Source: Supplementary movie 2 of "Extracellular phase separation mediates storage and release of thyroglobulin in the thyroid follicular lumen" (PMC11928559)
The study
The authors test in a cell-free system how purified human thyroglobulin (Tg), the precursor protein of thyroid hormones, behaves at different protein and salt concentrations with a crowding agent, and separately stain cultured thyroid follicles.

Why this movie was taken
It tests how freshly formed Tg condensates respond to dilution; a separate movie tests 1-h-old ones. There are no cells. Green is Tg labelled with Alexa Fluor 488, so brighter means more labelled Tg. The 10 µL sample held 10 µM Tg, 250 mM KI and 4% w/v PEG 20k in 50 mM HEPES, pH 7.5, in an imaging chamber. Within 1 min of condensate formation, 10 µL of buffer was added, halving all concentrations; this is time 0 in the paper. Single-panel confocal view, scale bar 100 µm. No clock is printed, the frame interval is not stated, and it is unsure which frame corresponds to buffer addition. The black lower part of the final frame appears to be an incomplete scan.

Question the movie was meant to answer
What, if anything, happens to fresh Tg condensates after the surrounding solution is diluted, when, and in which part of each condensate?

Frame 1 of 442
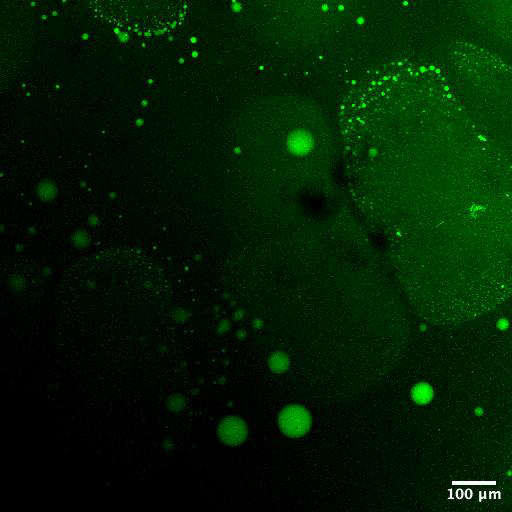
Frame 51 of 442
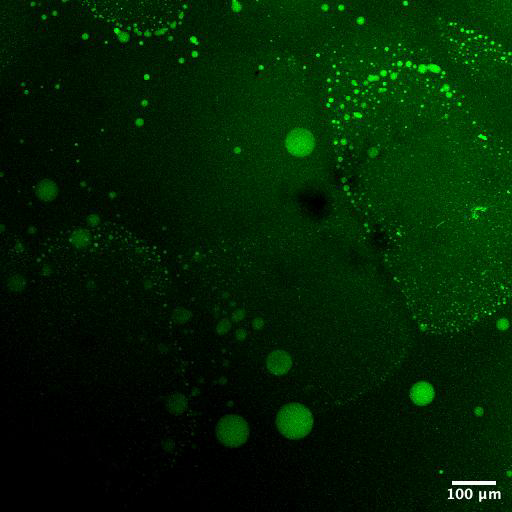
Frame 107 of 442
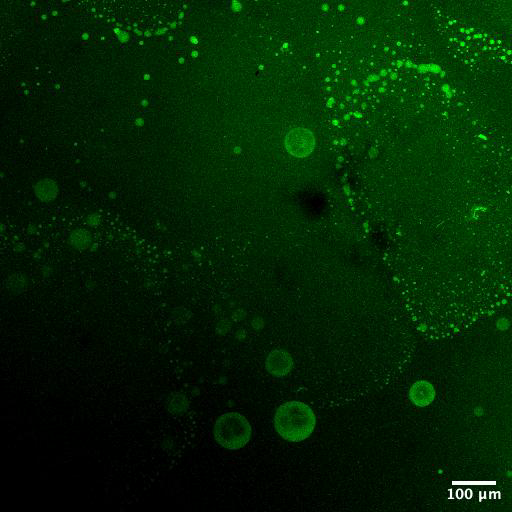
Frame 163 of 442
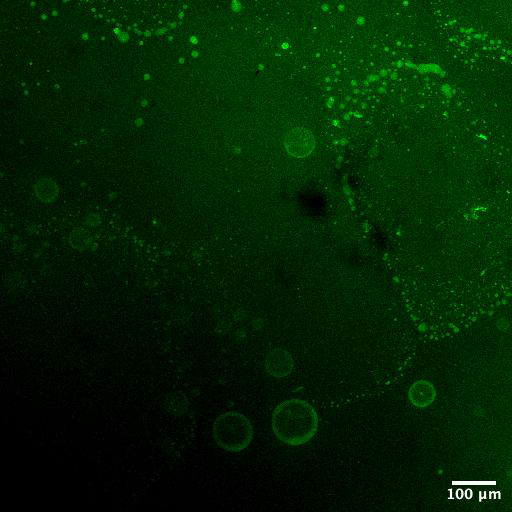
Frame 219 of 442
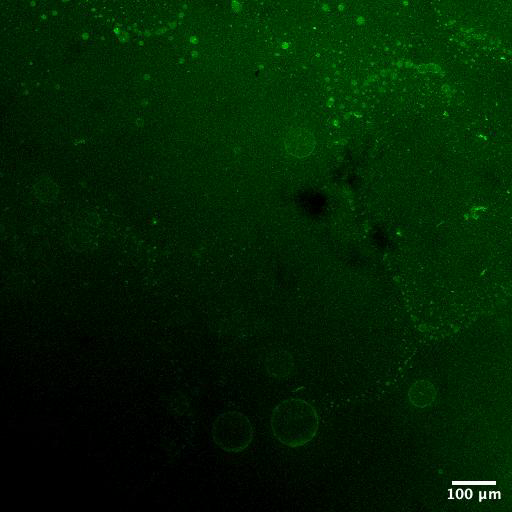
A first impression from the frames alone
Condensates swell and open cavities inside while the outer rim stays round. Frames: evenly filled bodies widen, pale inside, then show dark pockets that join into a lumen within a Tg-rich rim. Known: a simple droplet placed in undersaturated solution loses material from its surface and shrinks. Inference: water and small solutes (KI, possibly PEG) equilibrate faster than bulky Tg can leave, so the interior demixes; trapped solute could draw in more water and inflate the shell. A less permeable or more strongly bonded rim is an alternative. The lumen becomes paler than swelling alone explains, so Tg moved to the rim or left the body.

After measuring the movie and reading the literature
Diluted thyroglobulin droplets widen, hollow out, then fade
When fresh droplets of a thyroid storage protein are diluted, all six large ones that could be measured got wider instead of shrinking, then went dark inside and left a round bright rim, and five of the six still held an estimated four-fifths or more of their protein when the hollowing began.

No z-stack, solvent tracer or during-dilution FRAP exists, so true volume, a closed cavity and the cause cannot be tested. One test run as a check went partly against swelling: at frames 1 and 51 most droplet profiles fit a full-thickness dome as well as or better than a uniform sphere in a thinner section. Some flattening on the glass is therefore possible.

Thyroglobulin (Tg) is stored densely in the thyroid lumen. The source paper asks how a dense droplet returns it, and reports that after twofold dilution 'dissolution initiates at the centre', read as ageing of the interface.

What is seen is richer. All six measurable large droplets widen, beginning at frame 1; the largest goes from a radius of 35 to 56 µm by frame 201. The three outlines tested remain round. In all six the rim later becomes brighter than the core, at frames 61-131. In the largest droplet three dark pockets occupy the same places in independent odd- and even-frame averages, with thinning septa between them; the neighbour has two or three, less reproducibly, and the bright one a single minimum. A coarse threshold saw only one connected cavity. The rim then thins and fades without shrinking.

Is Tg lost from the centre first? At hollowing onset, five of six droplets still hold at least 80% of their estimated Tg under every optical section tried. The sixth, the upper one, holds only 50-63%, and the bright one may have lost up to 19%. Loss and hollowing therefore overlap, and estimates above 1 in two droplets show errors of about a quarter.

The reader's observation is confirmed, with an earlier start. Its interpretation is partly supported: swelling followed by internal demixing fits best (about 55%), but water entry, slow Tg and trapped PEG or salt are inference. Rim concentration did not rise in the fits, so movement of Tg into the rim is not shown. Flattening is the main rival (about 20%); it predicts widening and dimming but not septate pockets or a sharp lasting rim. The authors' stiffer interface is compatible and has FRAP support in undiluted, 20-min-aged KCl droplets.

Undiluted droplets stayed filled in movie 1, though they are much smaller, and look filled in Fig. 2 and Supplementary Fig. 2. One aged droplet in movie 3 faded without a significant rim.

Fig. 3A shows the rings; I found no widening, pocket or Tg measurement. The nearest known result is pocket nucleation inside condensates after fast composition change (PMC9908939); swelling before dissolution and inflation to vesicles are known too. This is a new case of a known kind, from one field.

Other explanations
1) Flattening or wetting on the glass seen through a thick 0.3 NA section, with the thin centre then opening. For: widening with dimming, the dome fits at frames 1 and 51, and aged drops wet. Against: edges stay round (3 of 3), septate pockets, and a sharp persistent rim, which spreading alone does not predict. About 20% as the main cause; may add to apparent swelling in any case.
2) The paper's reading: centre dissolves first because the interface aged first. For: FRAP on 5 condensates aged 20 min, plateau 0.29 centre v 0.19 interface, although the fitted half-time is shorter at the interface (20 v 26 s) and salt is KCl; the rim persists longest; the upper body lost much Tg by onset. Against: it does not predict widening in 6 of 6 or off-centre pockets, and 5 of 6 keep at least 80% Tg at onset. A stiffer rim is compatible with the best explanation. About 18% as sole cause.
3) Focus drift: static objects stay registered, onsets span frames 61-131, septa reproduce in split frames. About 4%.
4) Bleaching, saturation or dye access: static aggregates fade slowly and bleaching does not make septa; saturation affects chiefly the bright body. About 3%.

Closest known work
Nearest: PMC9908939, opened. Same: after a fast change of composition or temperature, dilute-phase droplets nucleate and fuse inside condensates, more in larger ones. Differs: poly-rA/PEG and G3BP1, not dilution to full dissolution; no swelling in passages read. 
PMC11733949, opened. Same: network swelling before dissolution. Differs: equilibrium bulk volumes, synthetic coacervates, salt increase; no hollowing in passages read.
PMC9306657, opened. Same: droplet to multi-compartment to single-lumen body with osmotic water entry. Differs: silk/alginate, charge/pH driven, stable vesicles.
PMC10275875, opened. Same: vacuole growth with droplet swelling. Differs: enzyme-driven DNA droplets that pop.
PMC11082165, opened: BSA drops move towards dissolution; no hollowing in passages read.
PMC12594852 and PMC8894376: seen only in listings.
Left as new: the sequence widening, pockets, round rim, fading in Tg droplets on dilution, and the estimate that most Tg is still present at hollowing onset in 5 of 6.

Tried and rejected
Claim that net Tg loss begins only after hollowing: rejected; upper retains only 0.50-0.63 at onset and bright 0.81-0.94. Claim of about threefold volume: demoted to 'if isotropic', since full-projection dome profiles fit frames 1 and 51 well. Size-ordered diffusive onset: not seen. Aged-drop ring in movie 3: not above random. Separate pockets by 50% threshold: one connected region; local minima in split frames used instead. Section thickness cannot be fitted uniquely, so ranges are given. First edge estimator failed on a crowded left body, dropped; a script crashed part-way in a check and was rerun in a check.

